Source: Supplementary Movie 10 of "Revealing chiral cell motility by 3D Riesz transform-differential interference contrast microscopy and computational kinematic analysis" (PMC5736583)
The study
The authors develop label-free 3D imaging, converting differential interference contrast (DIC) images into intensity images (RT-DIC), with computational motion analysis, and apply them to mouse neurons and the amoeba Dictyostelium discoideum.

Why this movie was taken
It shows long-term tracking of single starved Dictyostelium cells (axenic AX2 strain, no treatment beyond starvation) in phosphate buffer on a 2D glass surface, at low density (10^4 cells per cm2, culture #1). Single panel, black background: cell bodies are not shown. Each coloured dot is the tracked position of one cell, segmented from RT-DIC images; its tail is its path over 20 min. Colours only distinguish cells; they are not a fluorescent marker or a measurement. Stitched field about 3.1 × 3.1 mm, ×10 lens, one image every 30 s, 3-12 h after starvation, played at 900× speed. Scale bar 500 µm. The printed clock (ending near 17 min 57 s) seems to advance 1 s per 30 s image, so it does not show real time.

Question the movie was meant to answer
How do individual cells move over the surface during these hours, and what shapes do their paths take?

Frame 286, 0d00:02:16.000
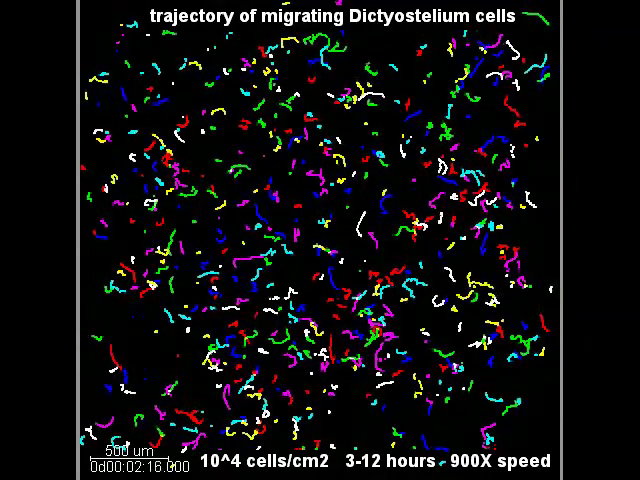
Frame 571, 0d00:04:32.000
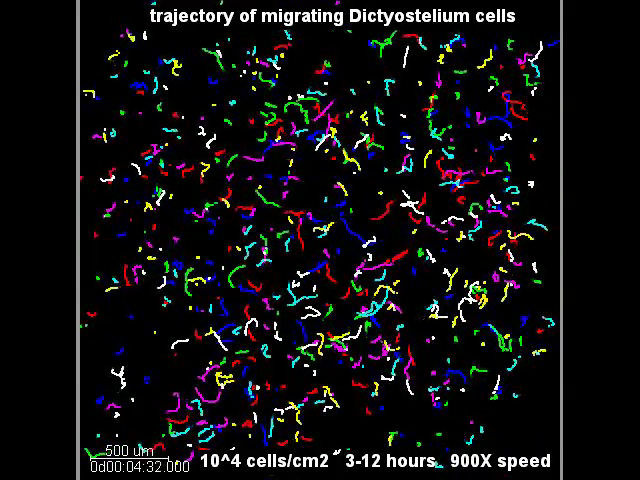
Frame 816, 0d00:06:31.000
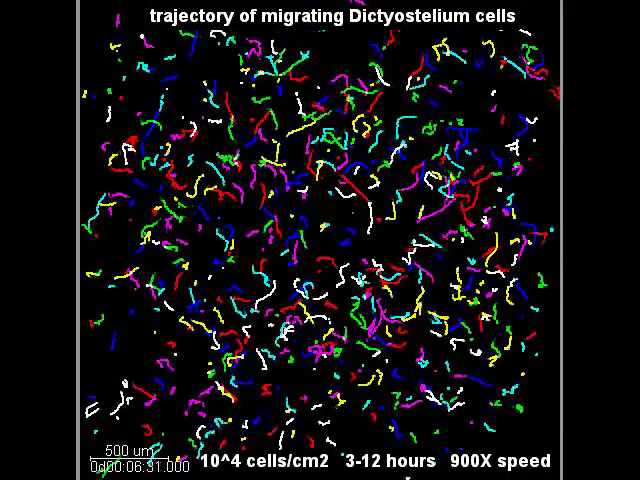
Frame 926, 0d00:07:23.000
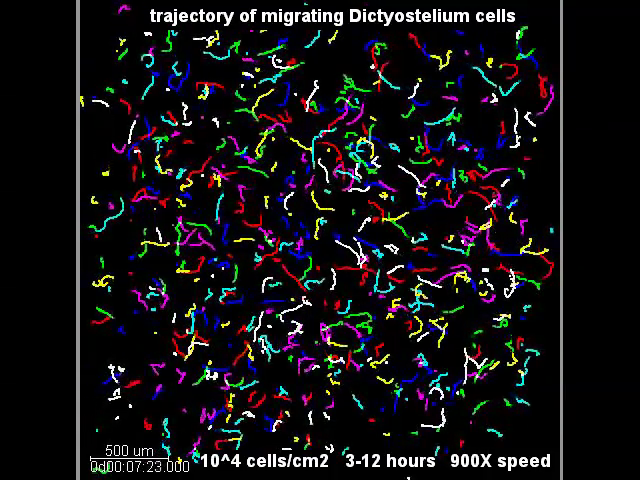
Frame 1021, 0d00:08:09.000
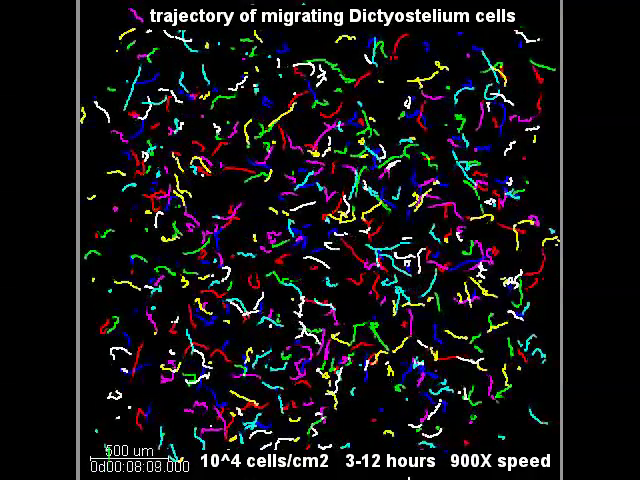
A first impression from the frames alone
Persistence rises to about 9-10 h and falls after 11 h with little change in speed. Tails are mostly short hooks at 4-5 h, longer and straighter at 7-10 h, and more crooked again by frames 2166-2246. The notes put typical 20 min displacement at 60-70, then about 90, then about 70 µm, while speed goes only from about 5 to nearly 6 µm/min. The cells therefore seem to change how long a front is held rather than how fast it advances. The rise fits known suppression of pseudopods away from the front in starving cells. The late decline, in cells that never visibly aggregated, is not explained. It could be an internal developmental clock running past aggregation competence, energy depletion, or accumulation of a secreted factor.

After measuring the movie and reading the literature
Starving amoebae steer straighter, then perhaps wander again
In one culture of starving Dictyostelium the trackable moving cells took straighter paths from 3 to about 7 hours with little change in speed, as is already known; after 10 hours the paths turned more again, but how far they travelled fell little or not at all and growing tracking errors may explain part or all of that late change.

Do starving amoebae change how straight they travel rather than how fast? One culture is available, so nothing here tests replication, and cell bodies are not visible in this movie.

Each pixel lights when a tracked cell arrives and goes dark about 20 min later at every hour, so tails can be rebuilt as timed paths. The method matches the directly visible markers of Movie 9, same culture, at 7-8 h: 23 and 67 um in 5 and 20 min there, 24 and 70 um here. The main set is unmerged, clearly moving tails, 16-27% of all tail pieces; the claims reach no further.

The rise is well supported. From 3-4 h to 7-8 h, 20 min displacement grew from 59 to 70 um and direction correlation over 4.8 min from 0.31 to 0.43, while 5 min displacement moved only from 22.4 to 24.2 um. All 6 of 6 early windows lie below the plateau. With barely moving pieces included the displacement rise is not significant, though the correlation rise is. This resembles published starvation-induced run extension at constant speed up to 7 h, with agreement from Takagi and disagreement from Li, who find stationary persistence. That fewer side pseudopods cause it is inference.

The stated peak at 9-10 h is inaccurate: the curve is a plateau from 6 to 10 h. Correlation then falls to 0.275 at 11-12 h; 5 of 5 late windows are lower, also in segments without big steps (p 0.002). Displacement falls less surely (70 to 65 um, p 0.06), not at all with merged tails included (p 0.61), and not significantly in whole tracks without hops, where the correlation fall is not significant either (p 0.19). The skeleton-based correlation also shows no late fall.

Tracking quality changes with time. Apparent steps above 19 um in a minute rise from 0.97 to 1.64 per 20 min, and injected hops lower correlation while keeping displacement, the same pattern as the step-filtered late data. In Movie 9, mostly touching cells have lower correlation (0.454 against 0.609), but displacement does not follow contact simply. Holding hop share fixed still leaves a fall from 0.471 to 0.327. I infer a mixture; real loss of direction memory is possible and unproven.

Tracked cells do not cluster more with time. A developmental clock and a secreted factor are untested. The source paper pools all hours and asks about clockwise bias. The deciding analysis is the original centroid tracks of all eight cultures, contact-free, by hour.

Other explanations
Tracking artefact alone for the fall (30%): fits kept displacement with falling cosine; jitter below the 3 px cut is not removed by my filter. Against: cosine in clean segments drops 0.550 to 0.464, and hop rate was already high at 8-10 h when correlation was only slightly lower.
Real late loss of persistence alone (20%): the fall is present with tracked neighbours over 52 um away (0.459 to 0.267). Against: displacement is kept in hop-free tracks, and many cells are unmarked (in Movie 9 about 81 non-white dots, which leaves out white tracks, for 116-134 segmented objects).
Crowding or aggregation: tracked heads do not cluster (Clark-Evans 1.03 to 1.07), but untracked cells are unknown and a few tails converge late. Movie 9 contact data are not monotonic: displacement is lowest in the freest windows (53 um) and highest at 40-70% contact (76 um), so contact alone does not give a simple account.
Merged-tail rejection: stable at 0.31-0.36 from 7 h, so unlikely to make the fall; it grows from 0.12 early and so changes which tails are kept during the rise.
Energy depletion: little support, as 5 min displacement and path length hold. Developmental clock or secreted factor: untested.

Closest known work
Nearest: PMC2729374 (opened), van Haastert and Bosgraaf 2009: same rise; speed constant 1-5 h, turns suppressed, dispersal area growing to 7 h. It stops at 7 h and counts pseudopods. Left as new: a plateau to about 10 h in one AX2 culture on glass and a possible later rise in turning.
PMC2358978 (opened), Li, Norrelykke and Cox 2008: isolated cells on agar for 8-10 h, persistence about 8.8 min independent of where the analysis starts; 12 trajectories. It speaks against a rise or fall.
PMC2444018 (opened), Takagi 2008: velocity and persistency rise with development to 5.5 h in cAMP-pulsed cells; no later times.
PMC3207821 (opened), Gole 2011: diffusion of fed cells falls over 12 h through a secreted factor; different state and measure.
No paper found (10 searches at most, titles and abstracts) with a late persistence fall in unaggregated starved cells. From memory, untested: older work on developmental regulation of single-cell motility reports a peak at aggregation and a later decline.

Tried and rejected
Skeletonised tails: showed the rise (Feret 56 to 80 um, 75 um late), but straightness was spoiled by end effects, and its unbranched-tail tangent correlation at 10 px rose and then stayed flat (0.73-0.74 from 7 h to the end), which goes against the fall. Free head linking: 16,112 fragments. Fixed-head tracking: lost heads (own-colour rate near 0.5), so its trend (37 um early, 32 um late, no clear rise) was discarded. Including merged tails inflates v to 10-14 um/min. Tail length display drift and merged-tail rejection tested as causes of the fall and not supported. A Movie 9 script failed on memory, rerun in a check.

